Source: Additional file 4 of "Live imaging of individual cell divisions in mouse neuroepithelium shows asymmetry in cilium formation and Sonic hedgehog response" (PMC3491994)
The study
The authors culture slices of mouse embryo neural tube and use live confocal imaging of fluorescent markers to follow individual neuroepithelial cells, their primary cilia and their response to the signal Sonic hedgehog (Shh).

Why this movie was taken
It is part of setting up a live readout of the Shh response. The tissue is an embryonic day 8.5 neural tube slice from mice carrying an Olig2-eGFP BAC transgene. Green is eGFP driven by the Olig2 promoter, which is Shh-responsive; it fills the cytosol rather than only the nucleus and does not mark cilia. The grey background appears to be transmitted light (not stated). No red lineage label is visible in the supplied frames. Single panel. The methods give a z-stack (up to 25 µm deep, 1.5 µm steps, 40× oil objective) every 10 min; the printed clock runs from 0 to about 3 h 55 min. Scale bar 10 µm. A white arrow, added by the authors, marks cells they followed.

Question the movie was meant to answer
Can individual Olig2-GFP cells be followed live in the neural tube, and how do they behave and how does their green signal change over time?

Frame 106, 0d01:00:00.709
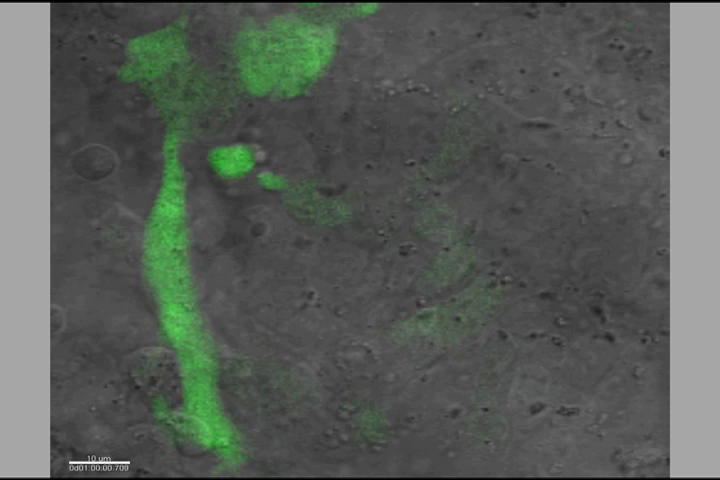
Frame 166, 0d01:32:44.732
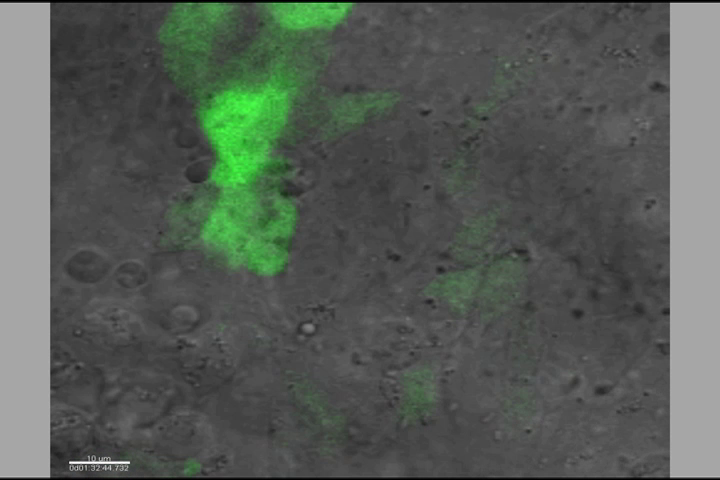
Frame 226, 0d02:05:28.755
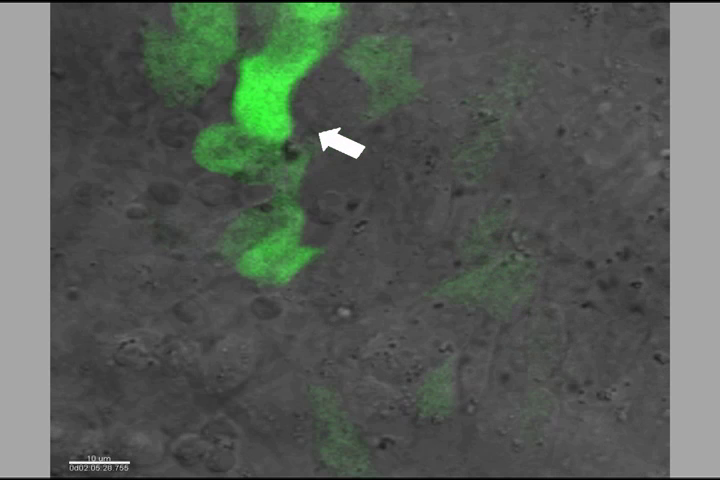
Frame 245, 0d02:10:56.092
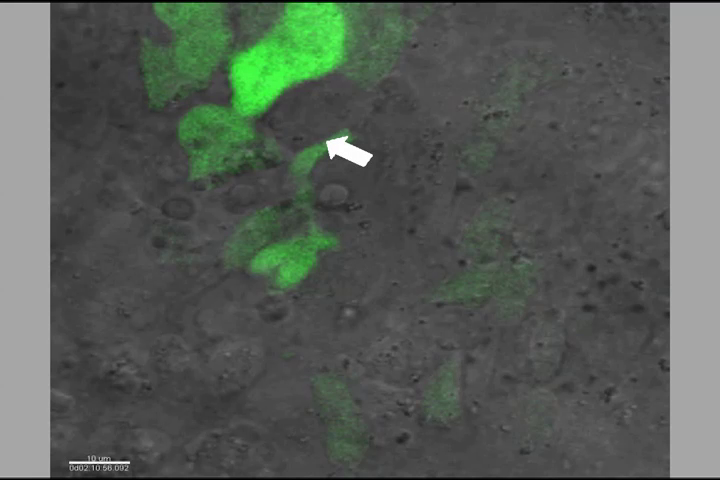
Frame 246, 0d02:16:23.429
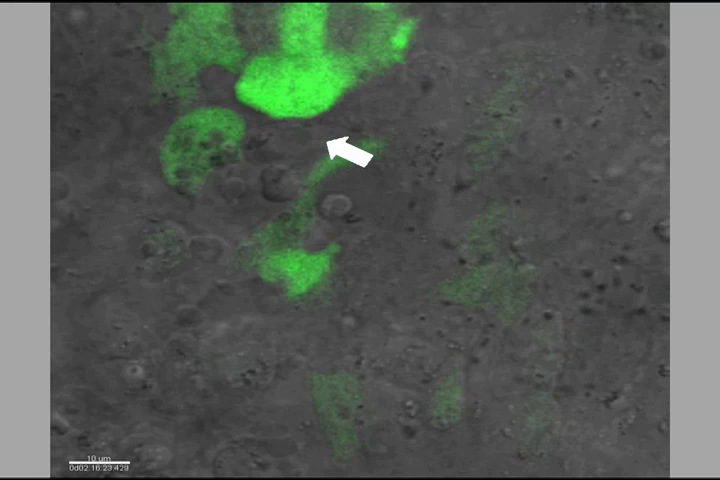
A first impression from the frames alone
A compact bright body separates from a cell, gains vesicle-like holes and enlarges into what may be the motile vacuolated cell. Seen: at about 54 min a bulb hangs from the third cell by a narrow connection. At 1 h it is a separate body about 7 µm wide, more intensely labelled than the cell it left. It then takes on a crescent or rounded form with vesicles along its edge (1 h 10 to 1 h 22), and a lobed, holey, larger and dimmer cell lies in the same area by 1 h 43. Identity is uncertain around 2 h. Inference: cytosol may first be concentrated by shrinkage and later diluted as the cell swells and vacuoles form. That sequence would fit recovery from a near-death shrinkage, macropinocytic vacuolation, or a cell squeezing out of the epithelium and re-spreading. Apoptotic fragments normally do not grow and then crawl, so the order of events is worth a second look. A larger cell moving gradually into the plane is the simplest alternative.

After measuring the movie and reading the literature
A bright compact cell becomes dim and holey
In one mouse embryo neural tube slice, one small bright green body probably becomes the larger, dimmer, hole-filled crawling cell seen later, but a single flat view every five minutes cannot show whether it swelled, spread out or simply moved into view.

The test that would decide this, total volume and summed eGFP through the stack, cannot be run: the file shows what looks like one optical section every 5.5 min. The claim rests on one event. Of two compact bright bodies followed, one is succeeded by a holey cell and one fragments and fades.

What is seen: at 54 min a green bulb lies against the third cell; at 1 h it is a free, sharply bounded body about 7 by 5 µm, brighter than its neighbour. Non-green vesicles appear along its edge by frame 140. By frames 160-190 a lobed cell with holes occupies the same place.

Is it one object? Outlines overlap by 37-87% at each step from 1 h to 1 h 43. Two later links are weak, with overlaps of 16% and 17%, one passing behind the bright spindle. The crawling cell later makes steps of up to 13 µm, so the links are possible but not proven.

Did it swell? Interior brightness falls from about 115 to 43-57 and this survives eroded and shrunken masks. Bleaching is not the main cause: most references held or rose, although one measure of the upper-left cell fell by about 30% later on. Growth is less secure. From frame 120 to 260 area rises 2.1-fold at a low threshold but 1.6-fold at a higher one, and is not monotonic at half-maximum. The undoubted holey cell's section alone varies from 82 to 158 µm2. Summed signal doubled between frames 110 and 120, so the body was at first only partly in view. Entry into the plane therefore contributes. Alone it poorly explains why the small section was twice as bright, but it remains a strong rival at about 30%.

Birth from the third cell is not established: the bulb is absent one time point earlier, a dark cleft separates most of it, and it also touches a faint cell. Cause and mechanism are untested. There is no death marker, and nothing distinguishes swelling from flattening, or macropinocytic from phagocytic holes. The second body shows that compact bodies here can disintegrate; it does not show that the first one recovered.

The paper does not report this. Its caption says two dividing cells are followed, and Figures 4-7 do not show the event. The other movies cannot test it. The nearest opened papers describe recovery after apoptotic shrinkage and reversible amoeboid conversion under mechanical stress. A slice pressed under a coverslip makes culture stress a ready cause, though that is inference. It is a plausible, modest, single-case observation.

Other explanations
(1) Only a larger cell entering or moving through the plane: about 30%. FOR: doubling of summed signal at 110->120; area 82-158 µm2 in one cell. AGAINST: a partial section should not be twice as bright inside as the full cell (115 against 43-57), unless the first part seen is unusually dense cytoplasm.
(2) Two different objects: about 15%. FOR: overlaps of 0.16-0.17; at 3 h 55 the holey cell disappears from one place and one appears 18 µm away within one interval. AGAINST: overlap of at least 0.37 up to frame 190.
(3) Recovery from apoptosis: about 5%. FOR: compact, bright, vesicles at the edge. AGAINST: no healthy earlier state followed, no marker; the other compact body fragments and fades, p90 about 180 to 52-73.
(4) Product of a division: about 3%. FOR: caption says two dividing cells are followed by the arrow; a rounded cell with a dark band lies nearby at frame 60. AGAINST: body much smaller and brighter than the supposed sister; arrow absent when it separates.
(5) Engulfing cell or shed apical tip: about 2%. The faint touching cell is still separate at frames 160-210; a shed tip would not become a whole cell.
The sub-question of macropinocytic versus phagocytic holes is unresolved: dark unlabelled bodies lie alongside, but no uptake is resolved.

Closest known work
NEAREST OPENED: PMC6170572 (passages read), anastasis review. Same: cells shrink, bleb, then regain form, and fragments may rejoin. Differs: known stimulus, markers, whole cells followed in culture.
PMC4328143 (passages read): zebrafish progenitors turn reversibly amoeboid when contractility rises or they are mechanically stressed. Same: embryonic progenitors, moving fast, pressed here too. Differs: no compact bright stage or vacuoles in the passages read.
PMC5653239 (passages read): apical abscission. Same: pinching in neural tube. Differs: only a small tip is shed.
PMC3989586 (passages read): spinal cord slice imaging; rounding before division only.
PMC6069860 (passages read): apoptotic cells and bodies at the mouse neuropore; no single-cell recovery in the passages read.
PMC4329815, PMC11542918 (abstracts only): macropinocytic vacuolation, including in cells that lose attachment.
LEFT AS NEW: only that one Olig2-eGFP cell in an E8.5 slice may pass from a compact to a vacuolated crawling form; each element is known elsewhere.

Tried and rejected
Automatic fixed-threshold components merged body and spindle, so hand-drawn boxes were used; they were re-tested with three thresholds, half-maximum, eroded interiors and shrunken boxes. Growth depended on the threshold; dimming did not. Transmitted-light registration failed, so positions are not drift-corrected. In-plane sum was not treated as total eGFP. General bleaching was rejected as the main cause, with the reservation that one measure of the upper-left cell fell by about 30%. 'The faint touching cell becomes the holey cell' was rejected: both are visible at frames 160-210. Body pixels were not at 250 or above, although the very brightest cells sit near a display ceiling of about 180.

